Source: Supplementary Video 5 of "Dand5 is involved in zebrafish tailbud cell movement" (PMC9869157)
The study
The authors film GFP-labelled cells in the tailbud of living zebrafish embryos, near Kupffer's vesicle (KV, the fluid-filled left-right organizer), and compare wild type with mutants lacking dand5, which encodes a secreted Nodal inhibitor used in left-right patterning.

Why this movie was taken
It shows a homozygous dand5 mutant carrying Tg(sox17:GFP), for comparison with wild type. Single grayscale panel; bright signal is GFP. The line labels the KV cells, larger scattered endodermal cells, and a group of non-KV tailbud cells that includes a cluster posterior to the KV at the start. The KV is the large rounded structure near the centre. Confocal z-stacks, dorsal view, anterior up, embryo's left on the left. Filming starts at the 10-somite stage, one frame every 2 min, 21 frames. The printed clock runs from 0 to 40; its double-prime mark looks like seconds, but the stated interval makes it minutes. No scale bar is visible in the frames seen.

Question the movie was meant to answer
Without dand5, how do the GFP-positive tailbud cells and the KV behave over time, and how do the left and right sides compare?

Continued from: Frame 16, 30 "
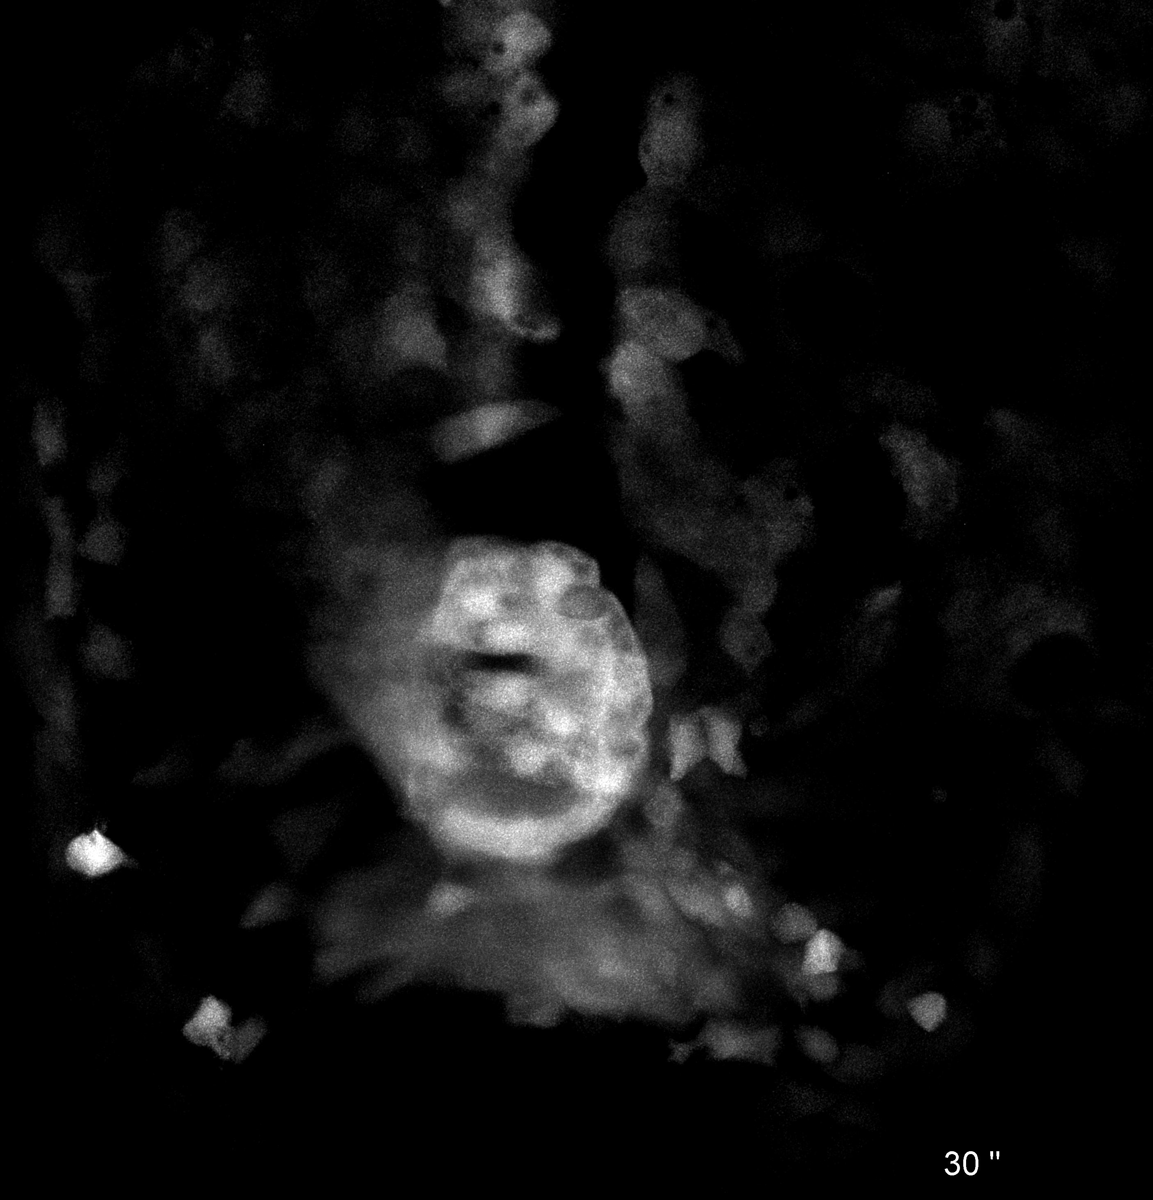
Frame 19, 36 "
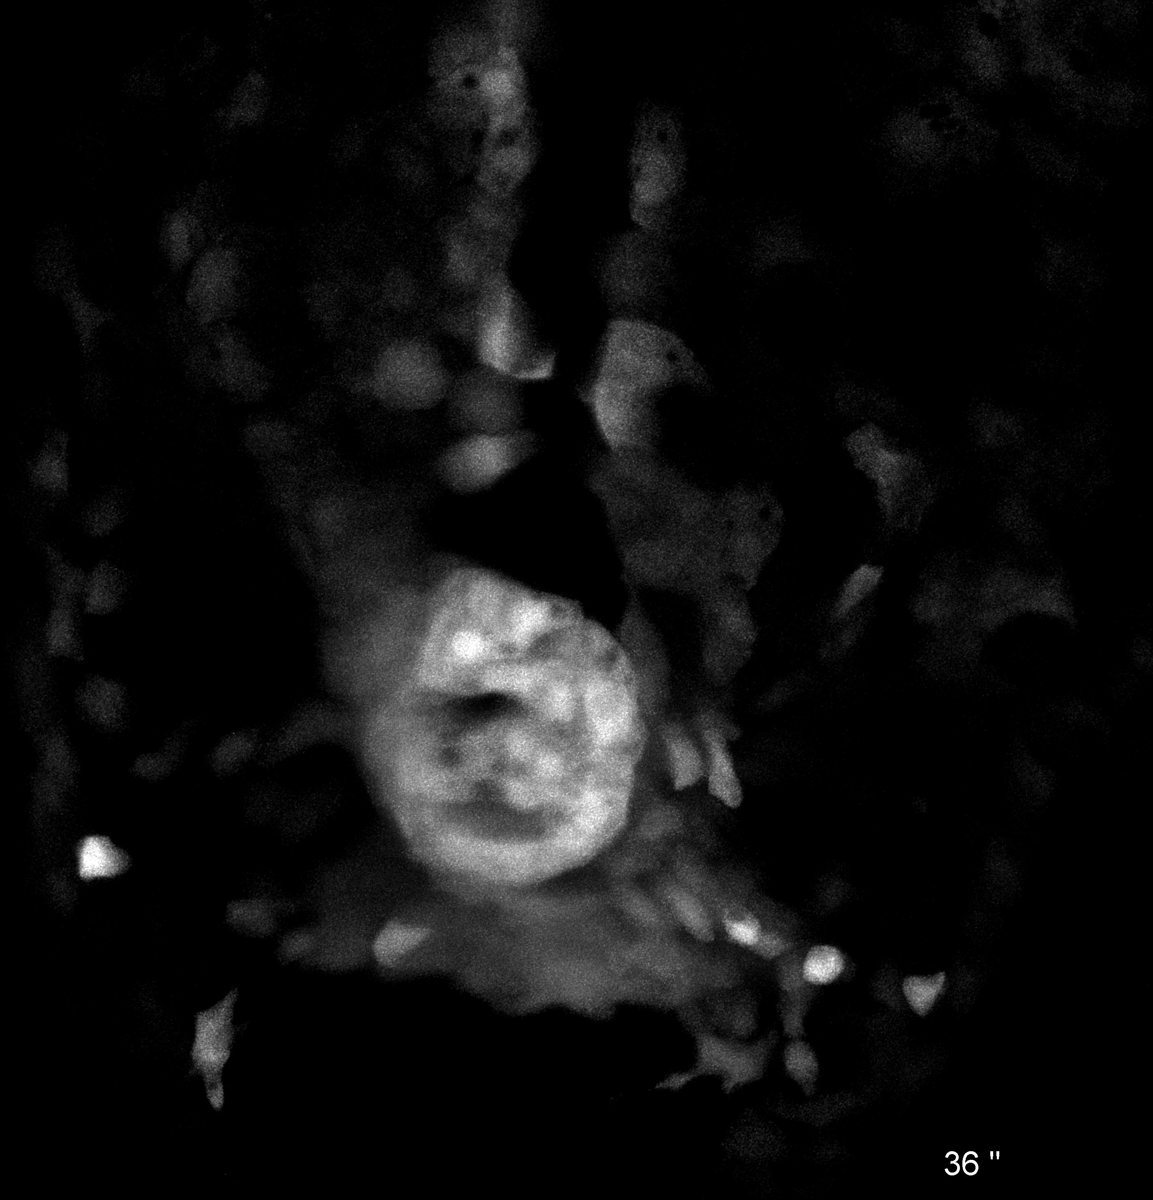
Tailbud cells keep crawling on both sides while Kupffer's vesicle (KV) advances tailward. The cell behind the KV slides left faster than the organ drifts and ends up at the cluster's left rear margin, further support for a motile tailbud cell. The right wedge cells lose their visible link to each other, lengthen, then draw close again, so their pairing is also loose; they still lag, covering roughly two-thirds of the KV's tailward travel.

On the left, the lower cell stretches into a spindle and its dim partner is no longer distinct, while the outermost cell retracts its process and holds its position. On the right, a spiky cell grows branched processes. A dim cell lying against the bright right-hand cell sends a tapering process rearward until it reaches the spiky cell's rounded neighbour, and the outlying cell creeps forward against the drift. The bright right-hand cell rounds again.

The KV roughly holds its length, but its right anterior wall flattens and the low-GFP area becomes indistinct, so a stable vacuole is less certain; focus may contribute. Axial endoderm travels further than the KV and its columns narrow across the midline, with facing protrusions from the two sides drawing close, supporting convergence.

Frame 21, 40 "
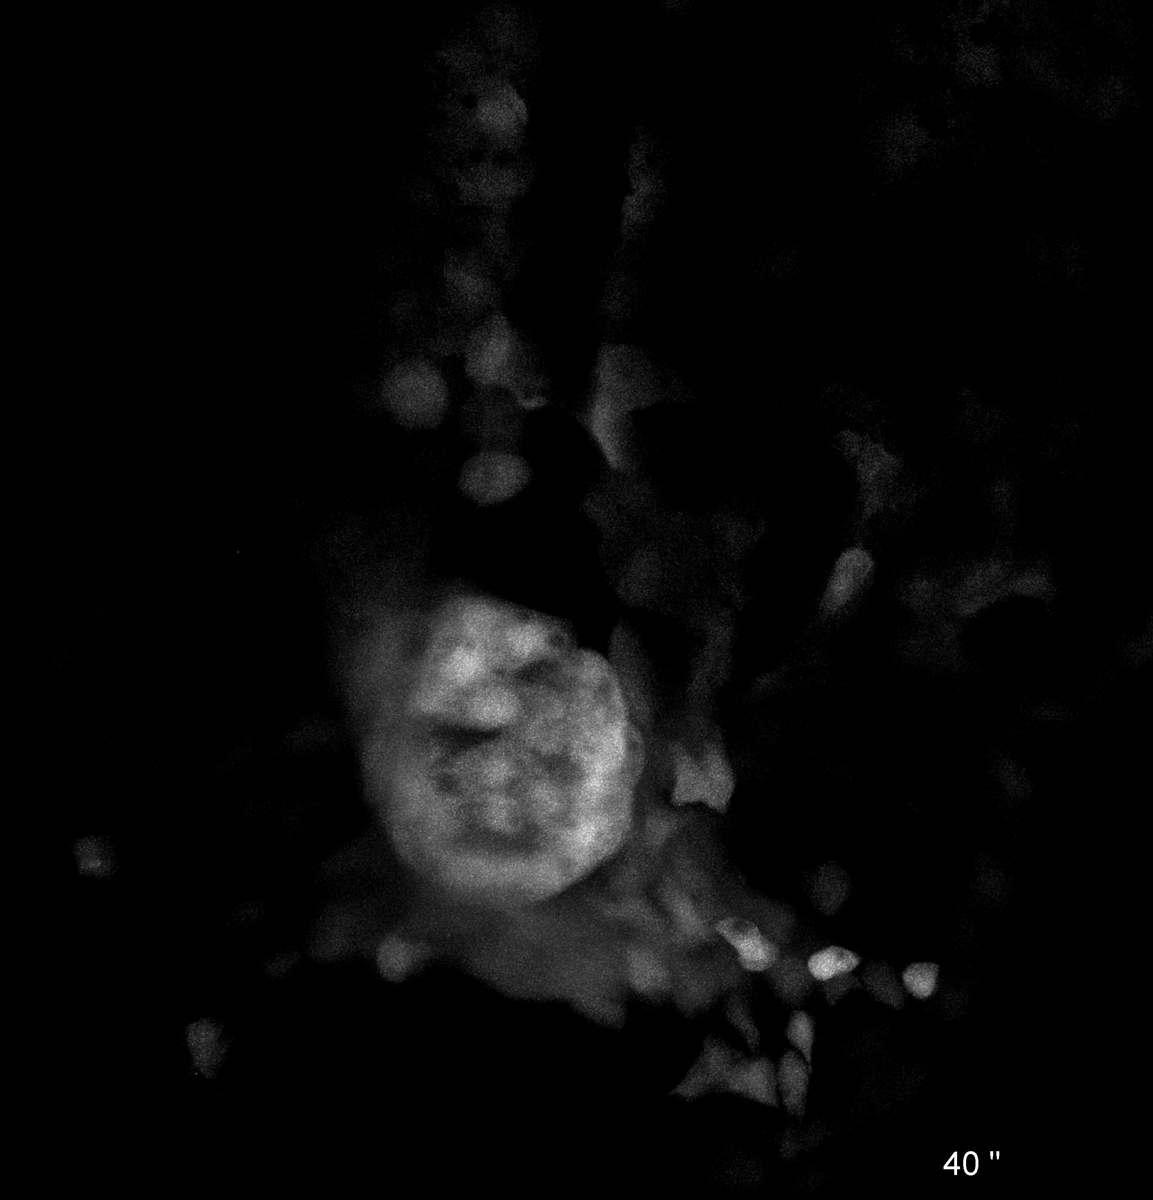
Tailbud cells keep remodelling their contacts as Kupffer's vesicle (KV) moves on. The right wedge cells draw together until no gap is visible, while trailing the KV's tailward travel slightly; fusion is unlikely, so they have probably re-adhered. Further right, the spiky cell shortens its longest process and broadens against its neighbour. The strand above that neighbour condenses into a second spindle body, so two spindles lie end to end; because the strand came from above, a cell moving in is likelier than division. The rounded bright cell elongates, and the outlying cell compacts and creeps forward.

On the left, the lower cell retracts from spindle to compact body and the outermost stays put. Both dim abruptly, as does the axial endoderm, while right-hand cells stay bright; a tilt or focus shift explains that better than GFP loss.

The KV stays closed but shortens slightly, and its right anterior wall indents. Ahead of it, thin protrusions from left and right endodermal cells appear to touch across the midline at 38 min. Over 40 min, tailbud cells move on both sides without dand5; clearer contacts on the right may partly reflect better focus, and mutant effects need the wild-type comparison.

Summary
Sox17:GFP marks Kupffer's vesicle (KV), endoderm and tailbud cells. KV cilia normally drive leftward flow that lowers dand5 on the left; here Dand5 is absent, and neither flow nor Nodal signalling is visible. From 0 to 40 min the KV moves tailward as a closed epithelium, probably through axis extension plus some drift. It shortens by roughly one-sixth to one-fifth, starting between 6 and 12 min, though focus may contribute. The axial endoderm travels slightly further, and its columns narrow across the midline, with facing protrusions appearing to touch at 38 min. This fits convergence, known for endoderm at these stages [PMC5450312].

The cluster's rear edge moves only slightly, and forward, so the KV closes the gap and the cluster flattens. Meanwhile its cells scatter. Wedge cells beside the KV's right posterior edge touch it by 6 min, lag behind its travel, and lose visible contact by 28 min. A cell behind the KV slides left from 18 to 36 min. Outlying cells on both sides round up, extend processes and retract them. Two right-hand spherical cells each resolve into a bright and a dimmer body (14–18 and 24–30 min), which may be division.

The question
The movie answers partly. Without dand5, the KV stays intact, and tailbud cells move, detach and change shape on both sides (0, 12, 24 and 40 min). Neither side clearly leads: two cells are already outside the cluster on the left at the start, one frees itself on the right by 6 min and another by 18 min, and one on the left by 24 min. The sides are not mirror images: the paired wedge cells contact the KV only on the right (12 and 24 min), and more separate cells are visible behind the right side at 36 and 40 min. The outermost left cell moves outward mostly until 18 min. However, it also gains from leftward drift, and outlying cells on the two sides end at similar distances from the KV. The blurred left KV flank and the left-sided dimming at 40 min suggest tilt, so cells may be missed.

In the companion wild-type movie the KV also advances through a posterior cluster, so that passage does not require loss of Dand5. Its authors describe the first cells leaving on the left in wild type and both sides leaving together in this mutant. This movie fits that description, but one mutant embryo cannot prove the difference.

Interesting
The KV shortens while the cluster behind it flattens (0 versus 40 min). The cluster may resist the advancing KV, or lumen volume may fall. I am moderately sure of the shortening, not its cause. Volumes from the z-stacks, laser ablation of the cluster and lumen inflation would test this.

The wedge cells touch the KV, then separate while remaining neighbours (6–30 min). The KV could offer temporary traction or simply slide past. I am fairly sure contact in view is lost; adhesion is a guess. Membrane and cadherin reporters, with cadherin perturbation, would help.

Outlying cells change between round, spindle and spiky shapes. Some rounding could belong to an actomyosin-driven motility cycle, but the two right-hand spheres that become paired bodies look more like mitosis, with unequal brightness as the main objection. I am confident of the shape changes, less so of the mechanism. Faster imaging with actin, myosin and nuclear reporters, plus myosin inhibition, would separate motility from division.

